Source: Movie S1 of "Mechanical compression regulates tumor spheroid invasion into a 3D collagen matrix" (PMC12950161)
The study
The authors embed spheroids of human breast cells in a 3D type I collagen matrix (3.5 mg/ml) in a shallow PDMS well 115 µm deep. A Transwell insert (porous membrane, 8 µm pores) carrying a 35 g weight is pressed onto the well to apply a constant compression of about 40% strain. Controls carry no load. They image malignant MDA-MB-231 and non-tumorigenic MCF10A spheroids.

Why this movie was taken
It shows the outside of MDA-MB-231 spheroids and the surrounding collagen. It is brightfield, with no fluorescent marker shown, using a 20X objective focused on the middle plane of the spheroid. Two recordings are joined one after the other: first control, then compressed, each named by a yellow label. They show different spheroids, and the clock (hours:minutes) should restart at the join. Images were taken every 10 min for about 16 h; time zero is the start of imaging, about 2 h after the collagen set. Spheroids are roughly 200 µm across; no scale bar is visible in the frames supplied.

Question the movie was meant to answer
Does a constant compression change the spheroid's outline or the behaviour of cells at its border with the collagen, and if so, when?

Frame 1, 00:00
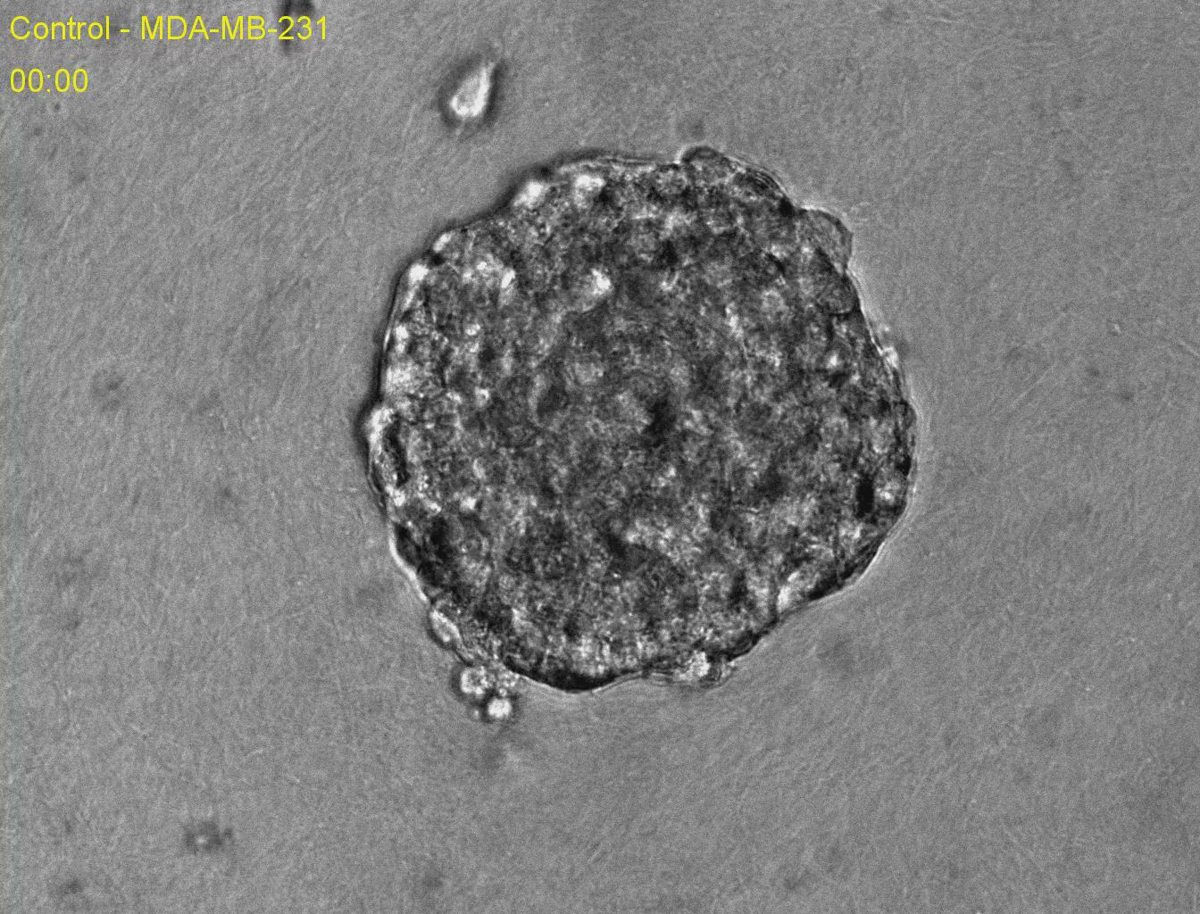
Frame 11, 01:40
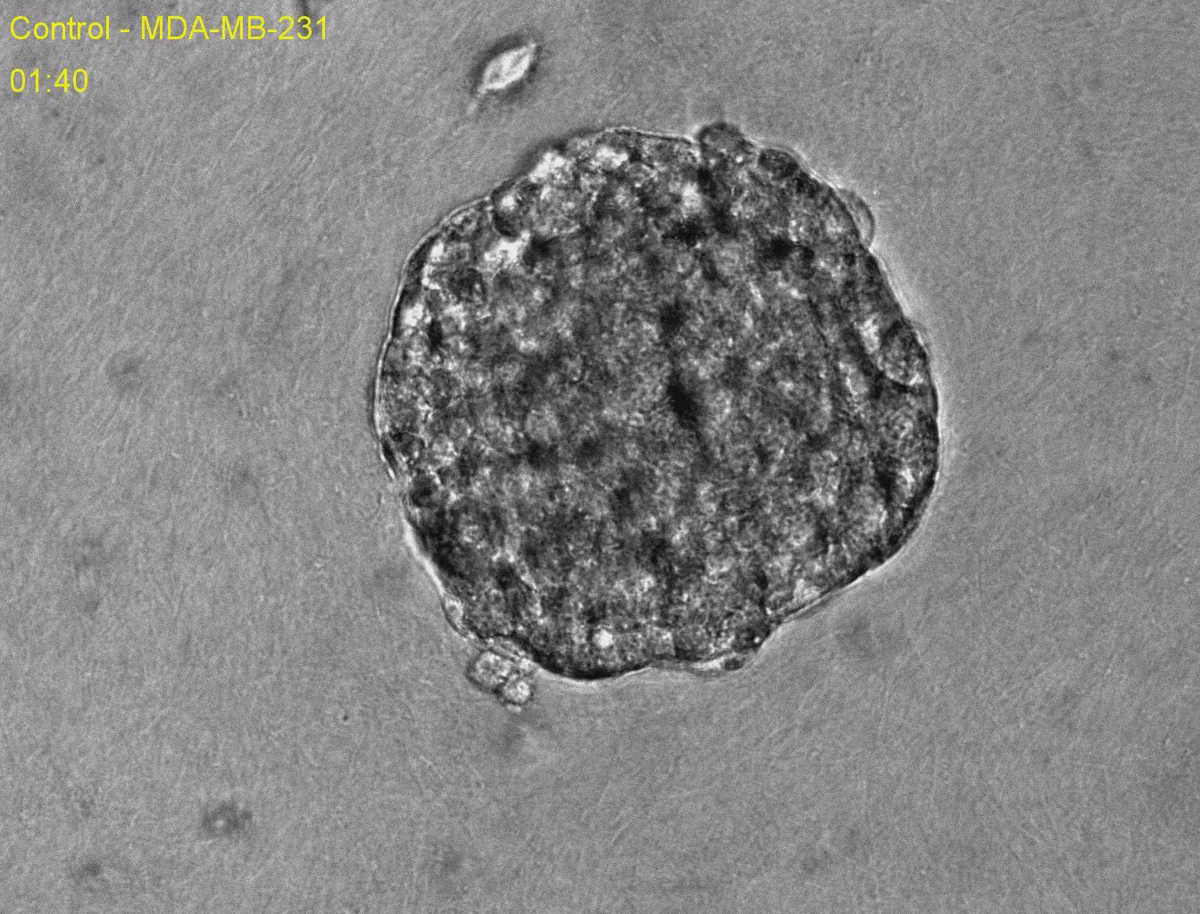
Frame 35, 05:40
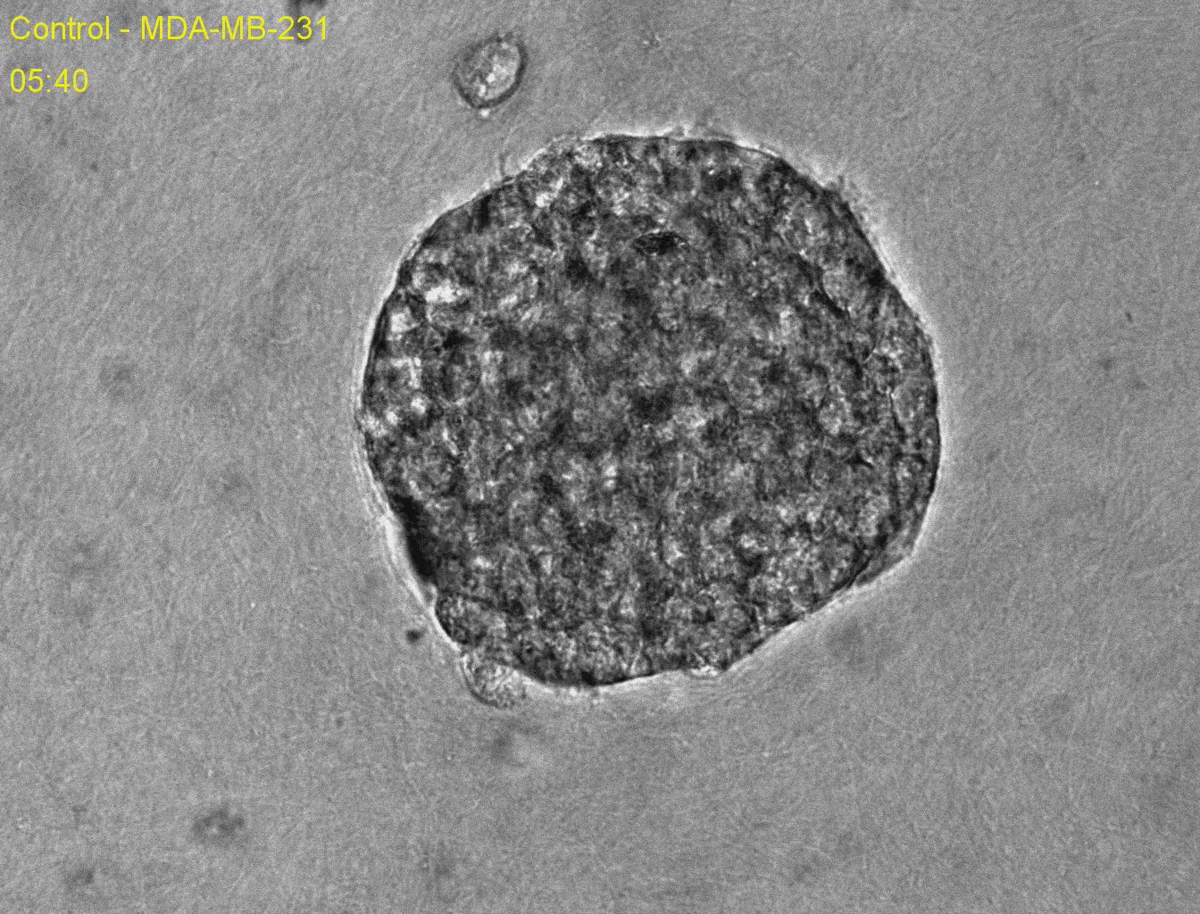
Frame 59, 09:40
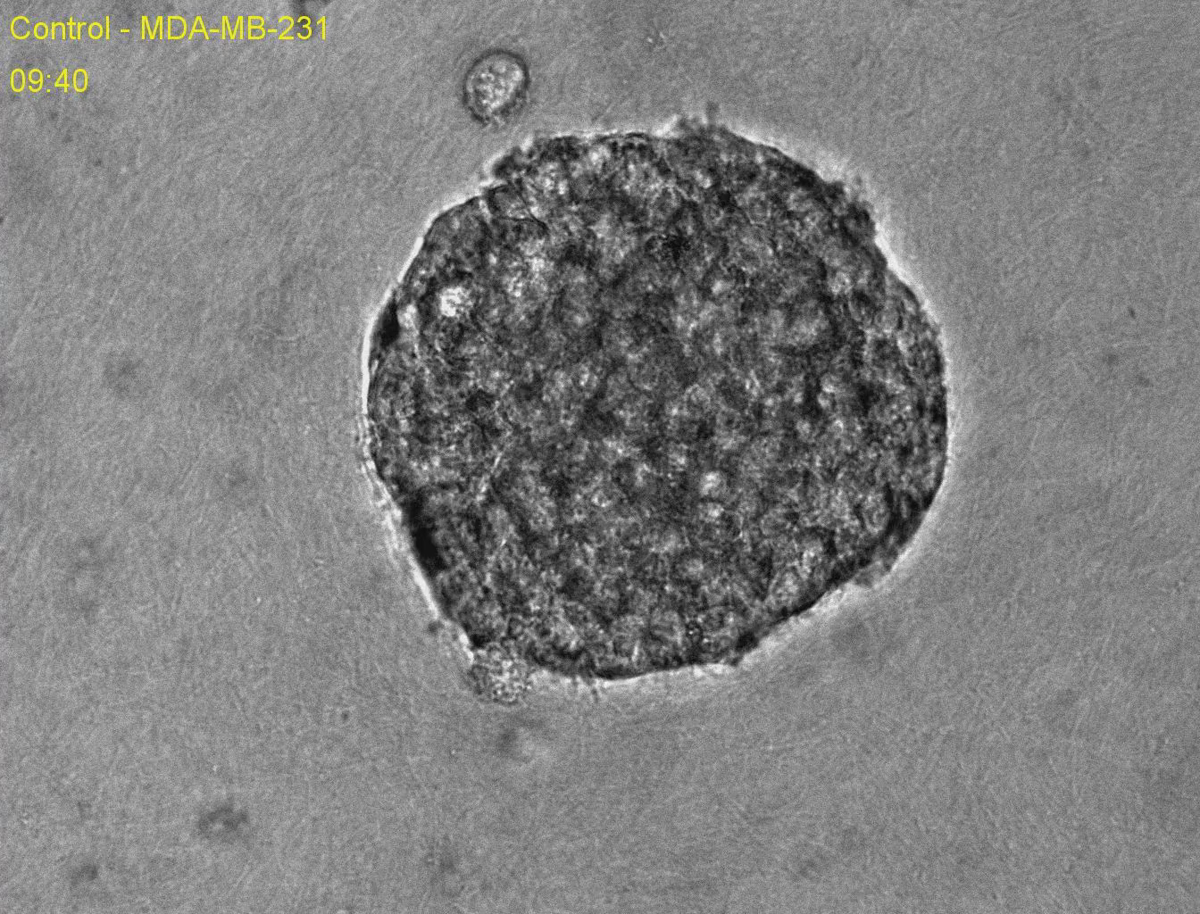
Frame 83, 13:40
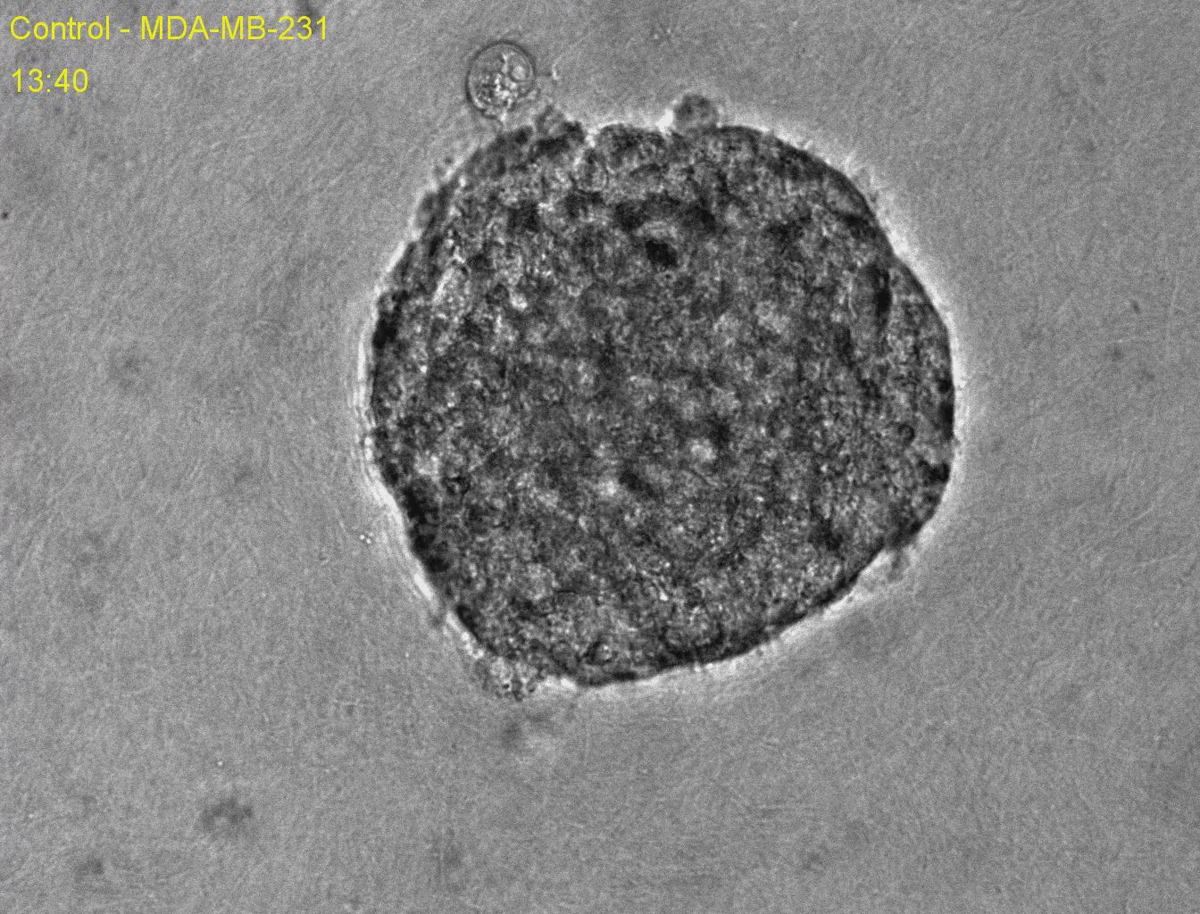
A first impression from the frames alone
The insert membrane appears only in the compressed recording, so load is confounded with a nearby porous surface. Seen: disc-like pores fill the compressed field and move with the sample, while no comparable pore field is visible in the control. Background: controls carry no load; it does not say whether an unweighted insert lies close to the control gel. Inference: a membrane near the spheroid could change the crawling surface, medium and oxygen supply, or confinement independently of stress. The early flat fans and fast outward movement fit a surface effect. If an unweighted insert was present but far out of focus, the spacing would still differ.

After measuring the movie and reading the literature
Loaded gels have a membrane; controls apparently none
In the brightfield movies the pressed spheroids lie under a porous plastic sheet that is not visible over the unpressed ones, so the comparison mixes the sheet with the squeezing, and whether the sheet itself matters was never tested.

The test that matters is missing. Nobody, in these movies or in the paper, placed an unweighted insert over a control spheroid, so no effect of the lid on escape has been shown. What can be checked is whether load and lid travel together, and in what is visible they do.

Pores appear in 2 of 2 compressed brightfield recordings and 0 of 2 controls. Density is 584 against 164 detections per mm2 in MDA-MB-231 and 621 against 92 in MCF10A. The control detections look like debris; a looser detector narrows the gap. Moving together is not diagnostic, because debris does so too. Size, density and the labelled Transwell plane of Figure S5 identify the 8 um pores.

Methods give controls 'no static load', and the panels I viewed show no pores over them. The controls therefore probably lacked a nearby insert, but the text does not say so. Keeping the overlay on unloaded cells is established practice in flat cultures of the same line. The confound is ordinary in kind and unaddressed in the text I read.

Crawling on the membrane is a further step, and the evidence is mostly against it in one spheroid. By eye, escaping cells are sharp where pores are blurred; I did not measure focus. Matrix texture moves toward the MDA-MB-231 spheroid, -1.7 um near and -0.6 far under load, while 30 of 35 tracked pores show no radial shift. The control pulls more (-2.4, -1.0), and MCF10A does not pull. The focused plane thus seems to be collagen, separate from the lid. Against this reading, Figure S5 still shows an elongated cell and dark bodies in its Transwell-focus panel, so some cells may lie near the membrane.

Two hand-tracked cells moved at about 0.7 and 1.2 um/min. The paper gives 0.117 um/min inside spheroids, but I found no 3D collagen speed to compare. Texture survived their passage fairly well, though slightly worse than elsewhere (0.56 against 0.62; null 0.20). A planar path other than the membrane is possible and unproven; collagen clefts guide melanoma spheroids.

Figure S5 also spans 255 um by its labels rather than 115, and the reported diameter is 212 um where constant volume predicts 258. This questions the 40% strain without disproving it. Figure 2 was not viewed. Load remains the likeliest single cause; an insert-only well would separate it from the lid.

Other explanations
Causes of escape; none is decided by this movie.
1. Load itself, as the authors say: about 0.45. For: 7 cells per spheroid against 0 (13 compressed, 17 control spheroids); compression effects with matched overlays in flat cultures. Against: no insert-only control.
2. A planar path other than the membrane (gel cleft, PDMS floor): about 0.3. For: broad flat cells; texture mostly survives their passage. Against: texture changed more where cells passed (0.56, SD 0.08, 35 windows) than elsewhere (0.62, SD 0.09, 126 overlapping windows; null 0.20), an earlier version had only 2 swept windows, brightfield integrates depth, and no cleft is seen.
3. Crawling on the membrane: about 0.15. Against: in S1 cells look sharp where pores are blurred (by eye), and texture moves while the membrane does not. In Figure S5, one spheroid, many outgrowing cells are visible at z=0 and -45.85 um. For: in the same figure an elongated cell at upper left and dark cell bodies at right remain visible in the Transwell-focus panel, so some cells may lie near the membrane.
4. Exchange through the lid (oxygen, medium): about 0.1; untested here. The authors assert sufficient exchange without measuring it.
Pores as dirt or debris: under 0.02, from size, density, their repeat in S2 and the labelled Transwell plane, not from common motion, which debris shares.
MCF10A under the same lid does not escape (1 spheroid in S2; the paper reports none), so a lid is not sufficient for that cell type; this says little about MDA-MB-231.

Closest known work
Nearest opened: PMC8722159 (passages). MDA-MB-231 on 8 um filters under agarose and weight; unloaded controls keep the agarose, and hypoxia is tested with a HIF-1a inhibitor. Same confound handled; flat cultures, not spheroids. What is left as new: only that this particular spheroid assay shows no matched lid in its visible controls.
PMC12077316 (passages): agarose disk also at 0 Pa; 2D monolayers.
PMC10753497 (passages): melanoma spheroids in a cleft between collagen layers; invasion along the cleft persists without collagen degradation; no load or porous membrane.
PMC10350096 (passages): preprint of the source, same control wording.
PMC6853323 (passages): MDA-MB-231 in collagen gels; no numerical speed obtained, so no 3D speed reference.
PMC9266885: search result only, not opened.

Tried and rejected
Common motion as proof of pores: dropped, since control debris does the same. Texture test with 40 px windows: 2 swept windows, too few; 26 px version has overlapping windows and shows slightly greater loss where cells passed. Coarse against fine tracking in 120 px windows: mostly the same shift within 1 px, too coarse for strain, with a few windows spoiled by cells. Combined run printed no numbers; only its map appeared. Cell speed as evidence of surface crawling: no 3D reference value found. Focus metric for cells against pores: not run. Searches in checks returned no critique of this assay.

